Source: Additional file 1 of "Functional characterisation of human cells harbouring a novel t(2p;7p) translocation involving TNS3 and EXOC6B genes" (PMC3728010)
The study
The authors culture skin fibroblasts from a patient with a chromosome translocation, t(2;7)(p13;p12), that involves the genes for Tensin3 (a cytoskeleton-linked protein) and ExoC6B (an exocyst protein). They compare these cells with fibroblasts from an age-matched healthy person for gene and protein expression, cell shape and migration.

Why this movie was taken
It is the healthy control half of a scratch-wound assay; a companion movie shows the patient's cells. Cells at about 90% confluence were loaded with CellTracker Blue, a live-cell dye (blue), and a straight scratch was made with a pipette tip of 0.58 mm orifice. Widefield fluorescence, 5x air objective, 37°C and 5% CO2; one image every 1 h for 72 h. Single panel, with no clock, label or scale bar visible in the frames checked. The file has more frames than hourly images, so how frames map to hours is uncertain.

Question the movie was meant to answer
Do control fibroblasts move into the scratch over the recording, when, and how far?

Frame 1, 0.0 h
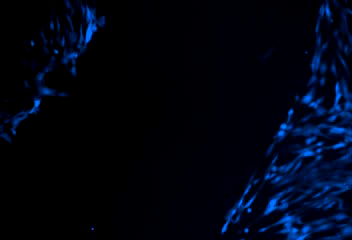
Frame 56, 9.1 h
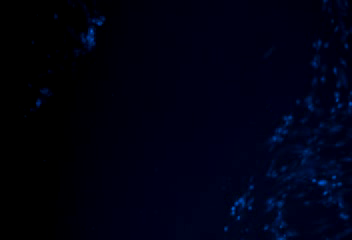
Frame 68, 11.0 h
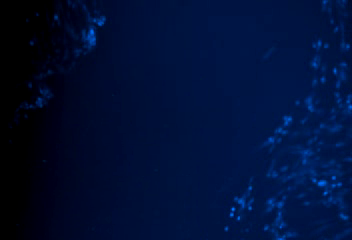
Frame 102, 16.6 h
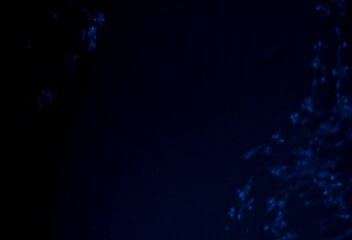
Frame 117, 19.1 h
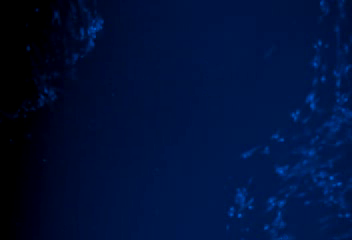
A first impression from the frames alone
The right-hand labelled sheet coarsens into strands, clumps and empty pockets instead of spreading into free space. Seen: an aligned, nearly continuous spindle sheet at 0 h becomes beaded within hours, then forms strands and arms around a pocket poor in bright cells by 39-43 h. By 72 h it is a few dense clumps. The gaps open inside the sheet as well as at the wound. Known: cell layers can retract in a dewetting-like way when contraction and cell-cell adhesion exceed substrate adhesion. Inference: the labelled fibroblasts may have crossed that balance, which is unexpected for healthy control fibroblasts invited to spread. Dye or light stress and invisible cells filling the pockets are the main alternatives.

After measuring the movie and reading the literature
Bright cells clump while dim cells enter wound
In one scratch-wound movie of healthy skin fibroblasts, the brightly dyed cells on the right gather into a few clumps over three days without the region as a whole shrinking back, while dimmer cells appear in the wound; why they clump was not tested.

What cannot be tested comes first. There is no viability stain, phase contrast or force measurement, so the cause of the clumping stays open, and so does the question of whether the pockets are truly bare.

In the one control movie, the brightly dyed cells of the right sheet do coarsen. Bright bodies in their starting footprint fall from 49 to 17, bright cover halves from 0.215 to 0.10, and the largest bright-free radius grows from about 18 to 48 pixels. The drop in number appears at three of three thresholds and with a fixed bright area, and comes after frame 121. The beading of the first two hours is a separate event, with a 61% loss of bright signal. 

Is this retraction? A motion measure that recovers added contraction of 3% per image finds no net contraction of the whole lower right: 32 of 69 steps are negative. Locally it differs. The lower clump contracts in 46 of 69 steps, though I chose that spot after seeing the outcome; a mid-right patch contracts early; and the upper strand shifts and is lost. So local gathering is seen, and regional retraction is not. Contractility as the cause is untested.

'Instead of spreading' is not right for the culture. Dim spindle cells appear in the wound from about frames 262-280, and mid-wound texture becomes persistent, r rising from 0.06 to 0.43. The paper's 72 h panel shows faint elongated cells across the wound. The pockets are less clear. By eye, dim streaks clearly enter one. A detector fired in four of five, but sparsely, and it failed its positive control, so I do not claim the pockets are filled.

The proband movie, one donor and one field, spreads without clumping. Its bright signal also fell fast, so bleaching or light at that level is not enough alone, but dye load and exposure may differ and Tensin3 cannot be blamed or credited.

Of the paper's figures only Figure 4 shows the assay. It prints the clumps, and its drawn front follows dimmer cells ahead of them. The text I read reports closure by 72 h and does not discuss clumps. By eye, its 36 h panel matches frames 288-300, nominally 47-49 h.

My best account, inferred, is a stressed bright fraction gathered into clumps while dim cells migrate (about 0.4). Local contractile condensation is close behind (about 0.35). Contractile holes and clusters are already known in smooth muscle sheets. In this movie, bright dye alone does not mark the migrating front.

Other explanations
1) Local contractile condensation (dewetting-like) of living cells, about 0.35. For: lower clump contracts in 46 of 69 steps, mid-right patch early, upper strand displaced and lost, margin of the lower bright band 11 px back, signal roughly conserved. Against: no net contraction of the whole lower right; clump centre chosen post hoc; contractility and adhesion unmeasured; ordinary cell-cell aggregation would look the same. 
2) Mostly visibility, with a continuous layer hidden by background and compression, about 0.15. For: dim cells are only a few percent above background. Against: bright bodies themselves merge at roughly constant signal. In the pockets, detections are sparse, which neither proves nor excludes it. 
3) Display, drift or focus alone, about 0.05. Against: persists at 3 of 3 thresholds and a fixed area fraction, the static mark at upper right stays put, and clumps appear in Fig. 4A. Remaining 0.05: other. Donor or Tensin3 effect: untestable with one movie each.

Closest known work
Nearest opened: PMC10008632 (passages). Smooth muscle sheets open contractility-driven holes, retract into aggregates and form mostly viable 3D clusters, modelled as fracture and active dewetting. Same: holes and clumps from a flat sheet. Differs: cell type, density dependence, phase contrast, live/dead staining and mechanics measured. Left as new here: only that clumping of bright cells coexists with dim cells entering a scratch in one healthy-donor dermal fibroblast movie; mechanism unknown. PMC8478414 (abstract opening only): confined rat embryonic fibroblasts become compact depending on contractility and adhesion; no scratch. PMC11853634 (passages): phototoxicity in dyed dermal fibroblasts, a mitochondrial pearl phenotype with red dyes, not sheet clumping. PMC8718804 (abstract opening only): blue light and PC3 motility. My searches found no paper on CellTracker Blue fibroblasts clumping in a scratch assay.

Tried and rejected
Ridge detector in fixed pocket boxes: dominated by bright cells. Persistence inside the initial sheet: r 0.57-0.70 throughout, so it cannot decide bareness. Dim-object counter: failed its positive control in the proband (33 down to 1-8 while cells were visible) and had false hits in the early control wound, so no cell counts are claimed. Maximum-hole value in the fixed box: no trend, includes open wound. Left-sheet Gini: confounded by illumination. My earlier summed flow is replaced by the validated strain measure. My earlier statement that the reader's refuting condition was met is withdrawn: it is met only sparsely and clearly in one pocket. Ten-word paper search rejected as failed.

